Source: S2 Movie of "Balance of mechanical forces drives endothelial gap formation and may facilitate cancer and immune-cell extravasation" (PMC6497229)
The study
The authors build a computational model of the mechanics of an endothelial cell monolayer (contractile forces, cell stiffness, cell-cell adhesions) and compare it with live imaging of cultured human umbilical vein endothelial cells (HUVECs). They are interested in the integrity of the cell-cell junctions, both at borders between two cells and at vertices where three or more cells meet.

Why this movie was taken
It is the experimental view of an untreated monolayer, for comparison with the simulations. HUVECs transduced with VE-cadherin-GFP (green, a cell-cell adhesion protein) were grown past confluence for 3 days on plasma-treated glass. No cancer or immune cells are described as added. Single panel, confocal microscope, 30X oil objective, 37 °C and 5% CO2. The methods give z-stacks of 40 µm (4 µm steps) every 3 min for time-lapses of junctions; the movie has 31 frames. No clock or scale bar is visible in the first and last frames.

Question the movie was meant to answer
How do the junctions of an undisturbed endothelial monolayer behave over time, and does their continuity change anywhere?

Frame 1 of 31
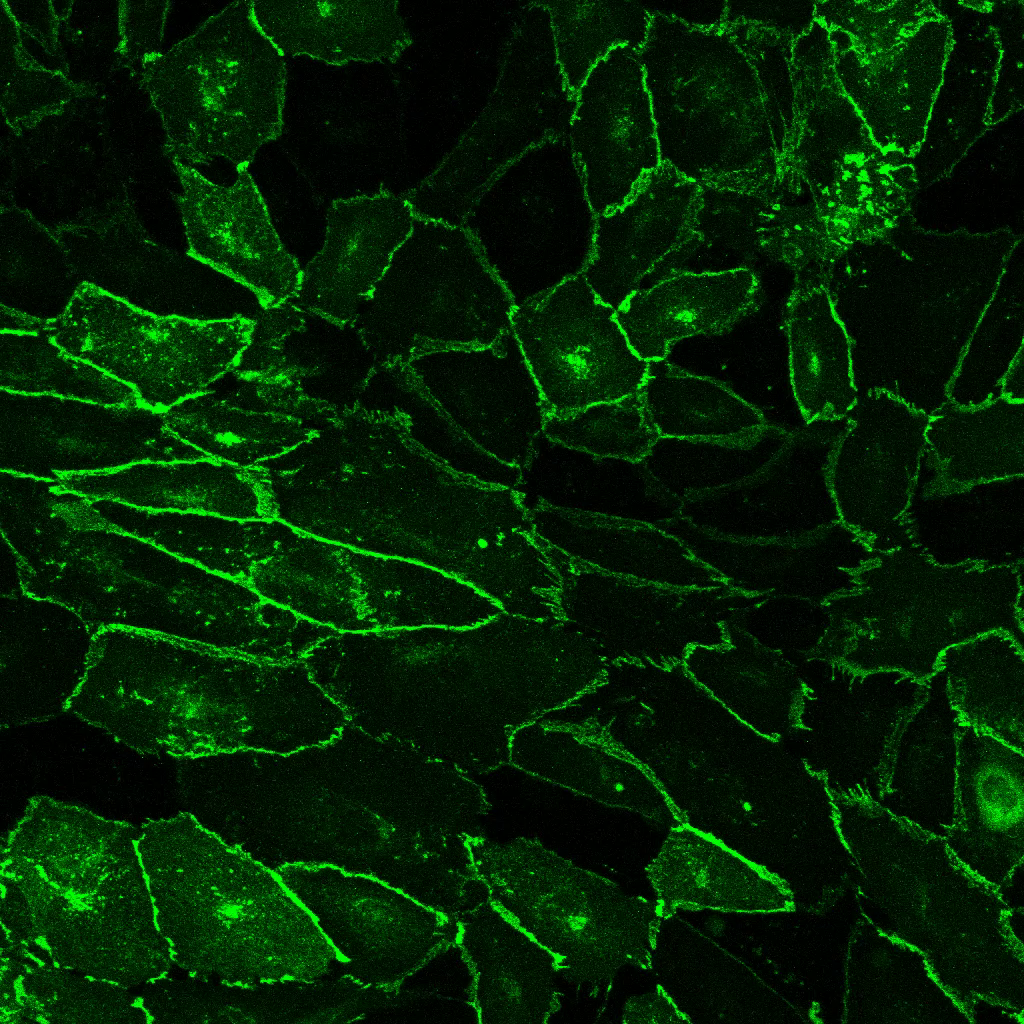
These endothelial cells hold their monolayer together by binding VE-cadherin on one cell to VE-cadherin on its neighbour, while catenins inside each cell tie those bonds to contractile actomyosin. Tension across a border can reinforce or rupture it, and bonds are continually lost and replaced. At vertices, pulls from three or more cells converge, so the movie asks whether continuity fails there or along two-cell borders without any added challenge.

The sheet starts out largely confluent but mechanically varied. VE-cadherin-GFP forms smooth, continuous lines along the elongated cells in the close-up, suggesting stable junctions with tension running along them. Elsewhere it breaks into short, comb-like spikes perpendicular to the border; in other endothelial work, such discontinuous junctions attach to stress-fibre ends and are highly dynamic (PMC2845098). Broad, mesh-like bands probably lie where neighbours overlap. Bright clusters near cell centres are probably VE-cadherin in Golgi or endosomes, the pool that exchanges with the surface. One patch of coarse clumps in the upper part of the sheet may be a disrupted or retracting cell.

Continuity is not perfect even now: a small dark pocket interrupts the shared border of two bright cells near the upper edge. Reporter level differs widely between cells, so a dark area may be a weakly expressing cell rather than a hole; a gap will be convincing only if labelled edges separate over time.

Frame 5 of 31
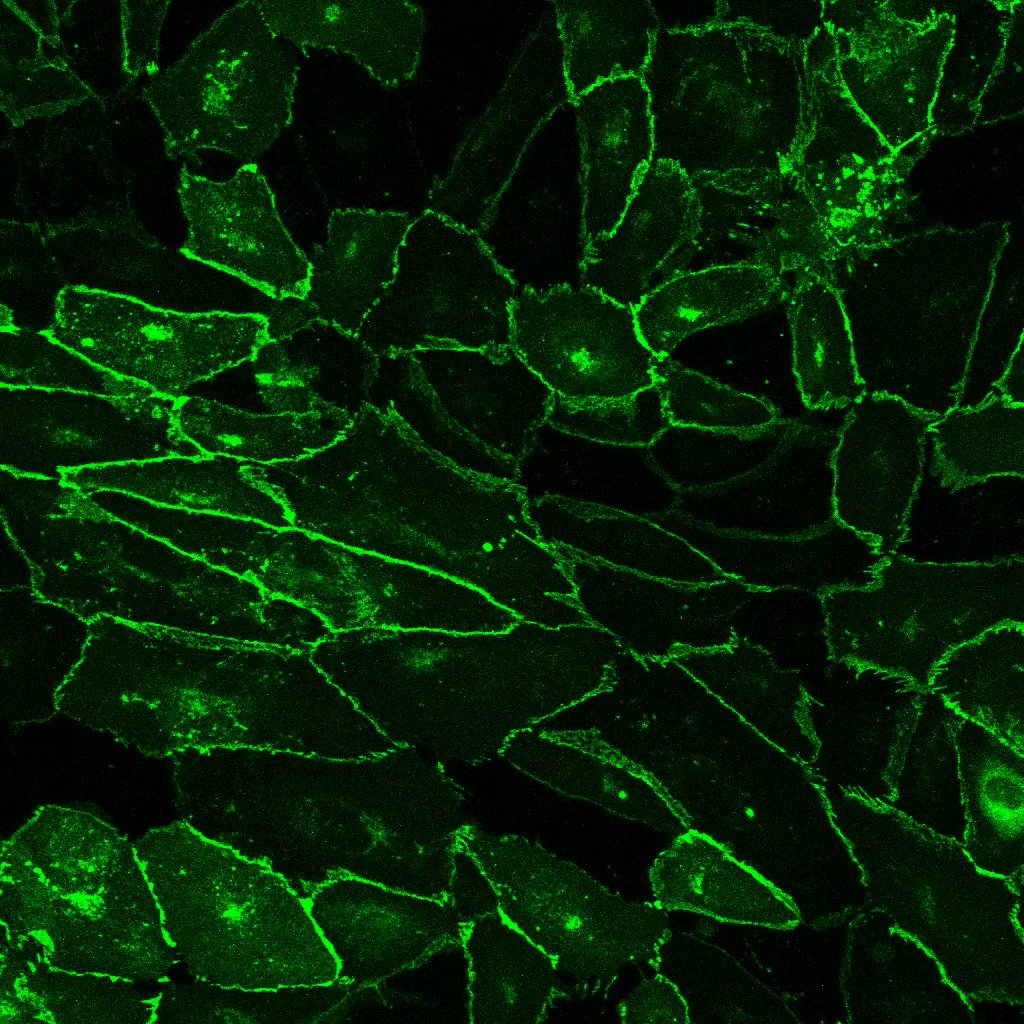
The monolayer is remodelling many junctions while most borders stay connected, over at least 12 minutes if the 3-min interval applies; the first step alone brings as much change as three or four later ones, so recording may have paused there. The long, smooth borders of the spindle-shaped cells persist, as expected if new VE-cadherin bonds balance lost ones under steady tension. Mostly within that first step, the mesh-like band at the blunt end of one spindle cell narrows into a serrated line, probably as overlapping membranes slide apart and actin pulls on the remaining contact. The jagged end border of the large cell below straightens, consistent with tension taking up slack.

The best candidate for lost continuity is the dark pocket between the large bright cell near the upper edge and the neighbour below it. It widens by about half in the first step and then holds its size, while a bright VE-cadherin knot still joins the two cells beside it. Late in the interval a second dark space opens at a vertex, where the large cell's lower border meets the next border. Two other unlabelled-looking areas, a wedge between the polygonal cell and its smaller neighbour and a pocket against a spindle-cell border, keep the faint signal of a dim cell, so they are more likely thin cell or slack membrane than holes.

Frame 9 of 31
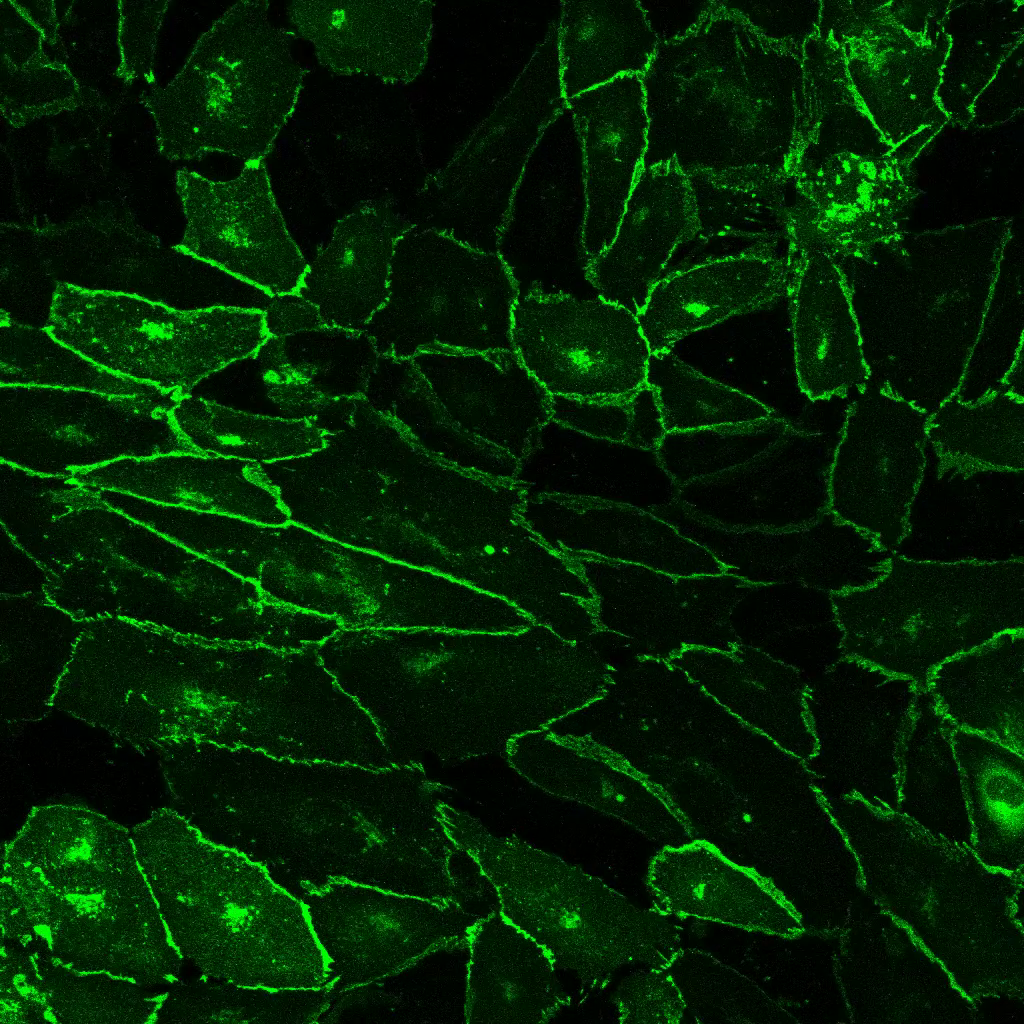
The monolayer keeps exchanging and reshaping junctions without falling apart. Over roughly 12 minutes, the spindle cells' long borders persist. The pocket against one of them swells, then collapses as that border straightens; faint cell signal stays inside throughout, so it behaves like a membrane fold or slack contact rather than a hole.

Continuity changes more clearly at a vertex: the large cell's oblique end border no longer reaches its serrated lower border. VE-cadherin is missing from that short stretch from early in the interval, but faint cell signal continues across it, so adhesion may be locally lost or diluted without a through-gap. Just beside it, the dark space at the tip of the lower border widens and merges with the neighbouring dark area, a stronger sign that the vertex is failing.

The large bright cell near the sheet's upper edge is losing contact with two neighbours. The pocket above its lower neighbour persists and opens to one side, and late in the interval the labelled edges between it and the bright cell beside it draw apart around a new small dark space. Both lie along two-cell borders, so openings are not confined to vertices.

The clumpy cell keeps a spiky flank and much the same footprint, so it is not clearly retracting; its neighbours remain largely in place.

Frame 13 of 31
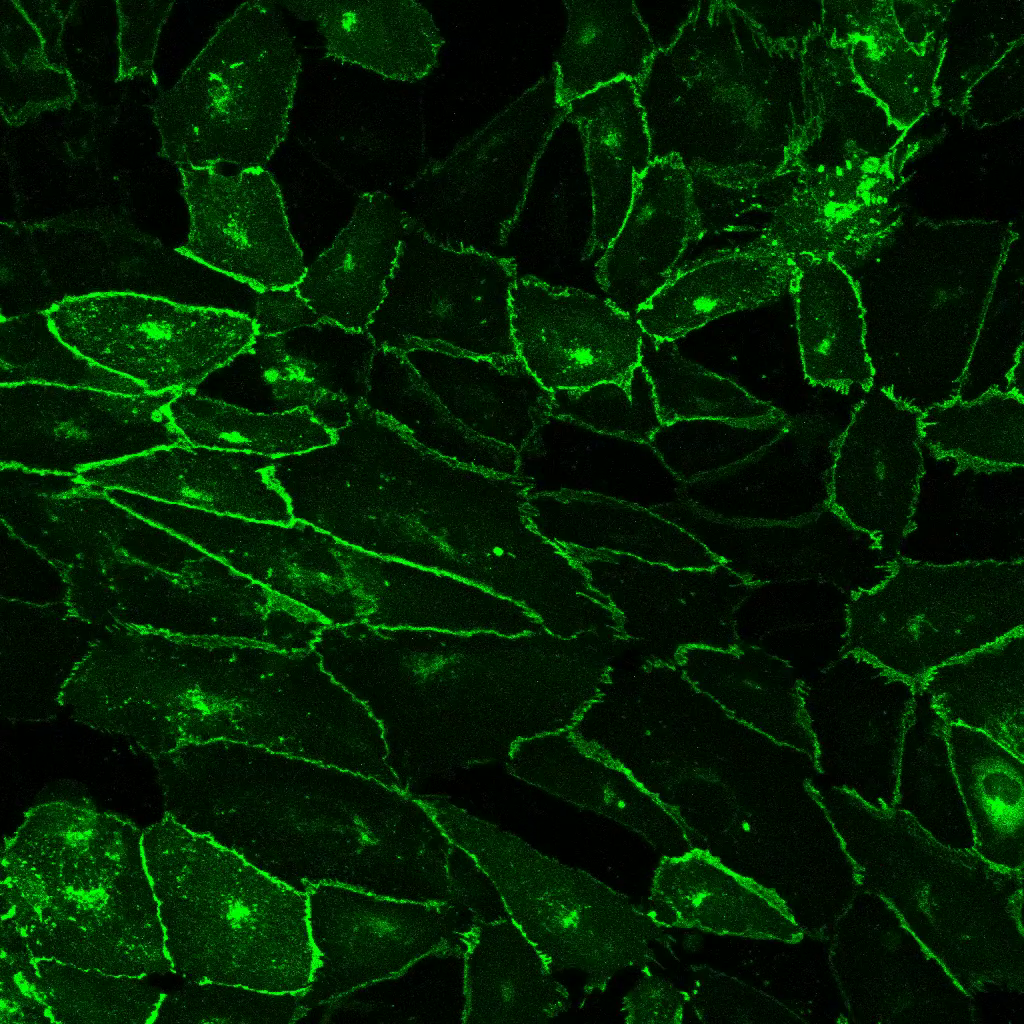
The monolayer is repairing some local breaks while others widen, so loss of junction continuity here is partly reversible. The dark pocket between the large bright cell near the upper edge and the neighbour below it rounds up, then shrinks to a small remnant as VE-cadherin lines up again along the contact, probably because the edges spread forward and re-bind. At the large cell's lower corner, the neighbour below pushes its own corner up early in the interval and rejoins the lower border. The interrupted oblique end border reaches this junction again by the end, and the lower border changes from serrated to mostly smooth and continuous, consistent with radial pulling giving way to tension along the junction.

Repair is not uniform. The space between the large bright cell and the bright cell beside it lengthens into a dark channel between two clearly separate labelled edges. A dark break at a vertex among the cells in the lower left widens about threefold.

The clumpy cell draws in slightly, then spreads a thin, dim sheet toward its lower neighbours, covering the narrow cleft between them, probably by actin-driven protrusion. Elsewhere, one elongated cell loses its corners and becomes lens-shaped, probably through altered cortical tension.

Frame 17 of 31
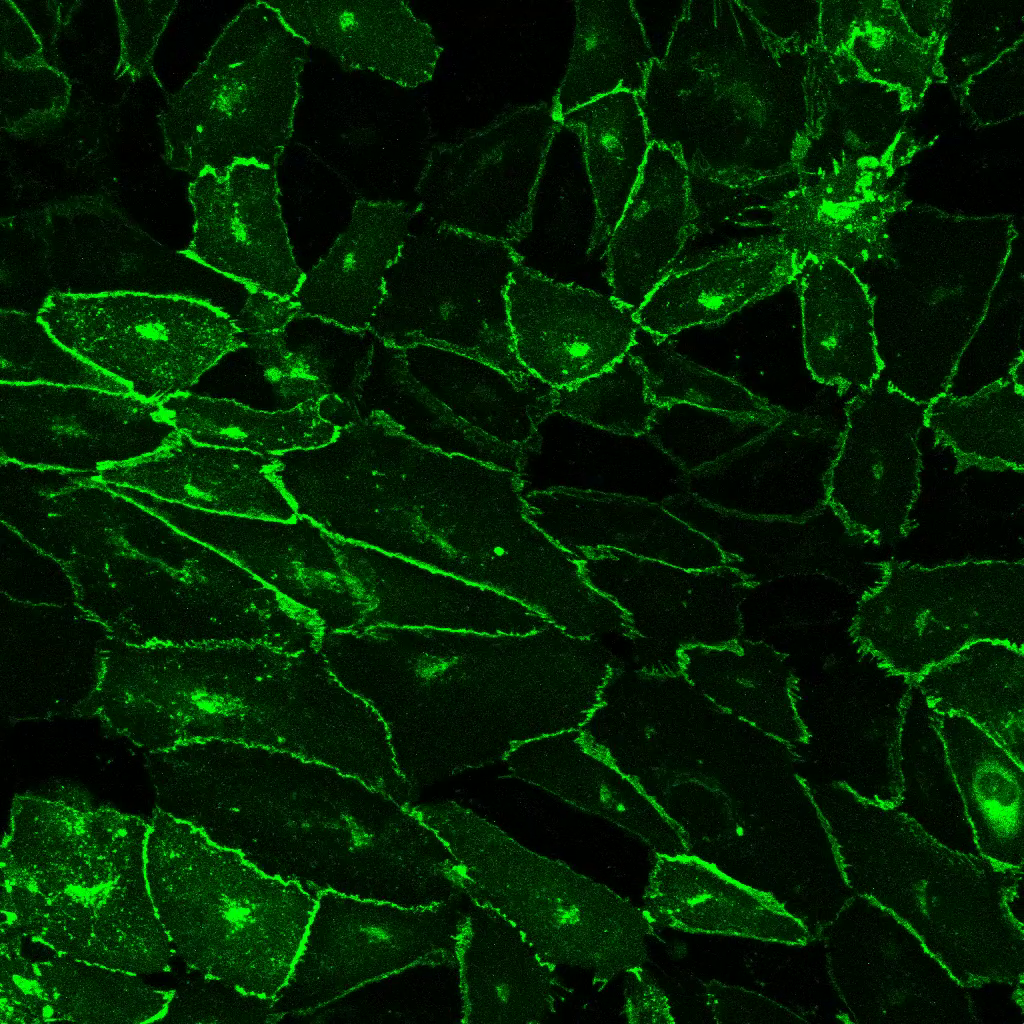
Contraction and junction turnover now seem to concentrate at vertices. At the spindle cell's tip, the VE-cadherin mesh and the small loop beneath it collapse progressively into a dense, serrated band, probably as overlapping membranes draw together and actin bundles pull on the contact. Only late in the interval do the neighbouring borders lose continuous label where they meet this band. At the opposite end of the descending border, VE-cadherin also thins where it meets its neighbours beside a dark area. These may be vertices starting to fail, but dim membrane could still span both sites.

Repair advances between the bright cells near the upper edge. The last remnant of the pocket closes, and the dark channel between the large bright cell and the cell beside it fills with faint membrane before a new VE-cadherin line forms. In other HUVEC work, small lamellipodia overlap the neighbour, lay down VE-cadherin and close gaps in this way (PMC7815704); here actin is not seen.

The large cell's free-looking flank withdraws while its spikes shorten into a flatter edge, consistent with contraction. The lens-shaped cell's blunt end, facing the small bright cell, loses its continuous line and turns spiky. The lower-left vertex break persists. The clumpy cell keeps its sheet over the cleft while its central VE-cadherin mass grows brighter.

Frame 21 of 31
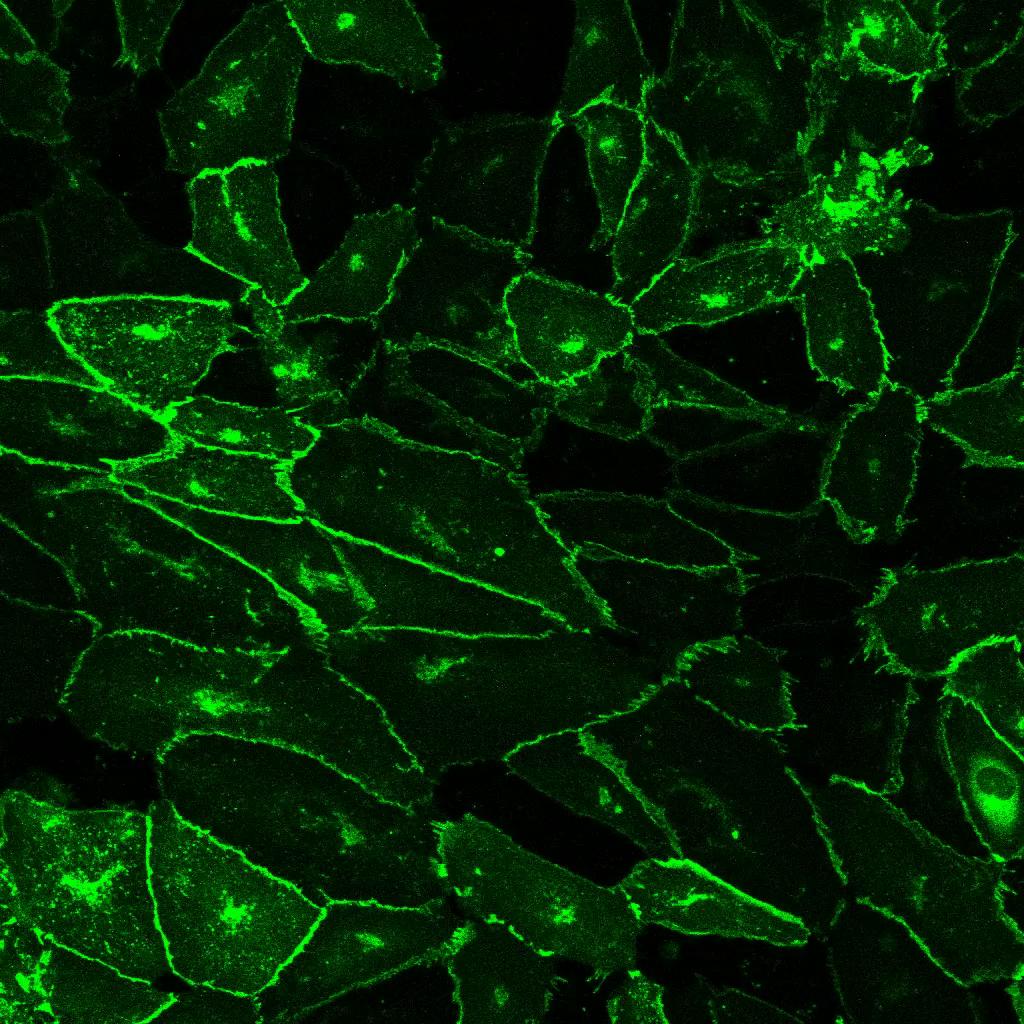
The vertex at the lower end of the descending border fails a second time. The neighbour below pulls back its serrated corner and its contact with the dim elongated cell loses its continuous label; the labelled edges become clearly separate late in the interval, as expected if contraction outpaces bond renewal. Faint cell signal fills the space they leave, so adhesion is lost there but the glass is probably still covered.

A small dark space opens late beside the lens-shaped, speckled cell, where its blunt end faces the small bright cell below the tall cell. It is darker than the dim cells around it, a better candidate for a true opening.

The spindle-tip vertex holds better than I suggested: its dense band becomes comb-like, but faint serrations still link it to the descending border, probably sharing the load among discrete actin-anchored contacts.

Other contacts advance or strengthen. The large cell pushes its blunt flank outward while the comb on its upper border partly smooths, and the cell right of the descending border extends a corner, drawing its lower edge into one long continuous junction. The clumpy cell loses its long spikes on one side but keeps a thick arm on the other, with no clear loss of area. Failure thus stays local, while most two-cell borders remodel without separating.

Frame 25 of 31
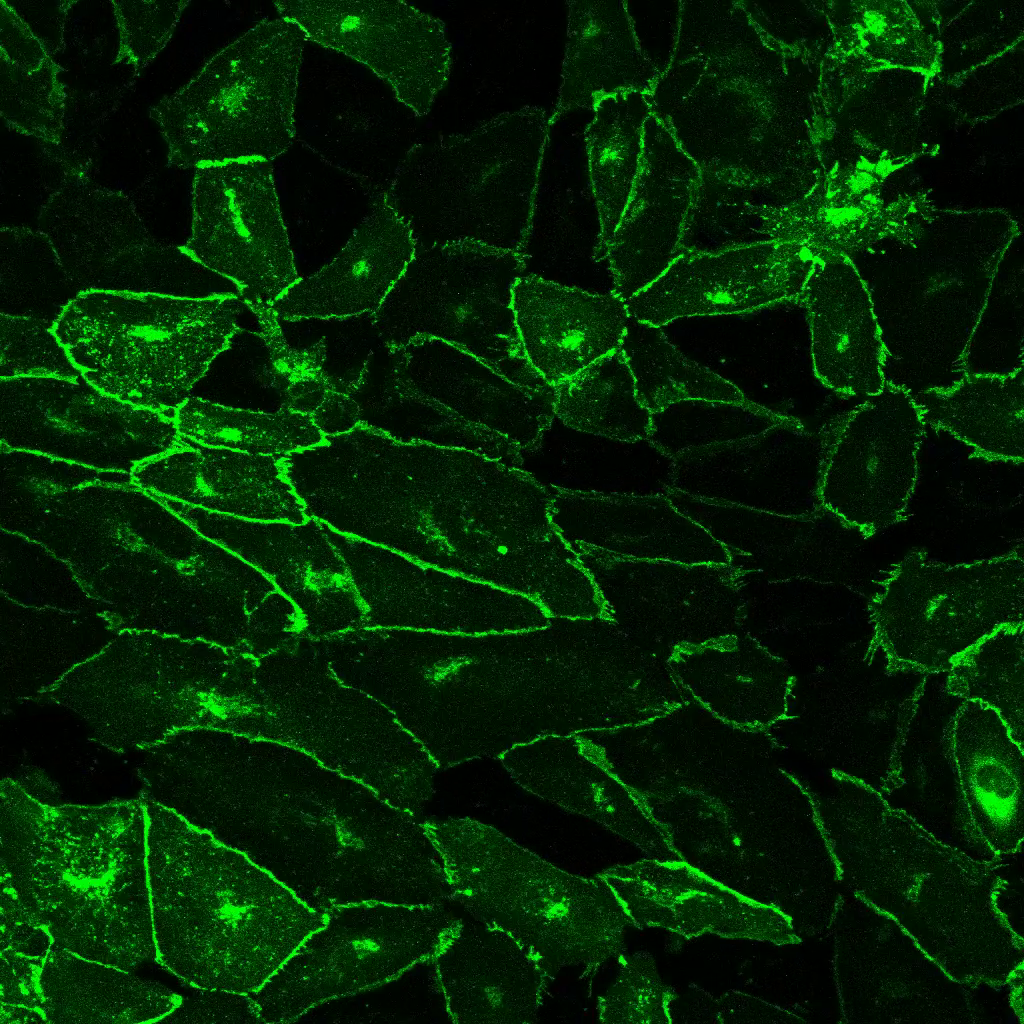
Opposite outcomes appear at the two ends of the descending border. At its upper end, the spindle-tip vertex gives way: its labelled link to that border disappears in the first step, and the comb then retracts into a compact VE-cadherin cluster, so my reading that it was holding needs correcting. The pull probably exceeded what the few remaining anchored contacts could carry. Dim signal still spans the site, and a curved line emerging beside the tip may be a new overlap or contact, so this may not be a through-gap.

At the lower end, the neighbour's corner moves back up and VE-cadherin again links it with the dim elongated cell, supporting reversible failure.

The small dark space beside the speckled cell, below the tall cell, persists with little net growth while the small bright cell's broad arm still borders it.

Near the upper edge, a small cell's pointed corner withdraws quickly and squares off, opening the adjacent dark space, probably by contraction after adhesion is lost. The lower-left break persists. Elsewhere, a slack arched border pulls straight, and the polygonal cell gains a straight line with its lower neighbour, while two-cell borders mostly endure. The clumpy cell again bears fine spikes.

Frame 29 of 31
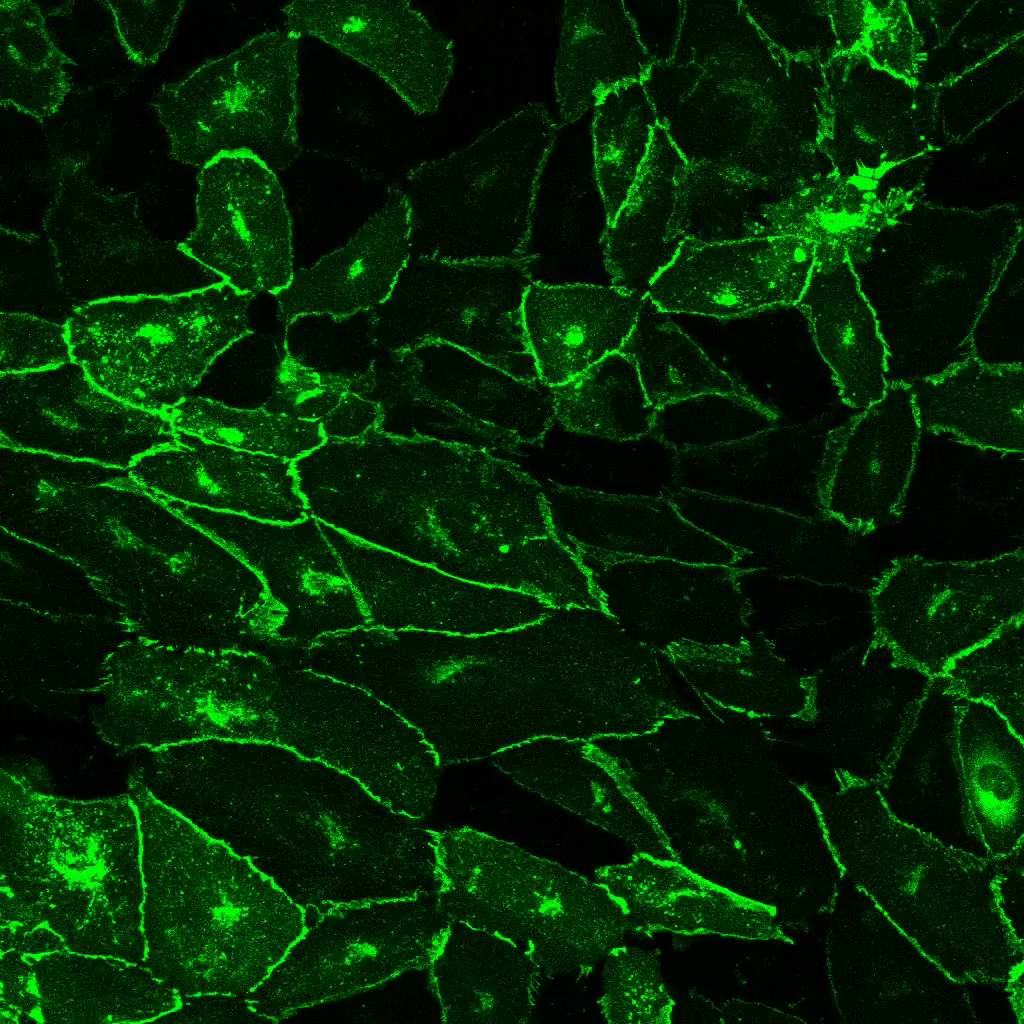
The monolayer again loses continuity at a vertex. Where the tapered end of a tall cell meets the heavily speckled cell, a right-hand neighbour and a small bright cell, the small dark space already present more than triples in the first step as the small cell's broad arm pulls aside. Fine strands cross it briefly, probably retraction fibres; the arm then thins to a thread while the opening rounds up and darkens. By the end it is darker than the dim cells on either side, making it one of the stronger gap candidates. A sudden jump suits adhesion giving way under stored tension better than slow drift. The tall cell's opposite VE-cadherin border bows outward while staying continuous, so tension and shape have probably changed across that cell, though the order of cause and effect is unclear.

At the spindle tip, the compact cluster spreads into a VE-cadherin mesh. Membranes probably overlap there again, which would mean its earlier failure was partly reversible. The cell below holds on elsewhere, but its pointed flank withdraws abruptly midway, leaving a blunt, spiky edge, as expected if contraction outpaces anchorage.

The lower-left vertex break now appears largely closed, so persistence did not make it permanent. Most two-cell borders still remodel without separating.

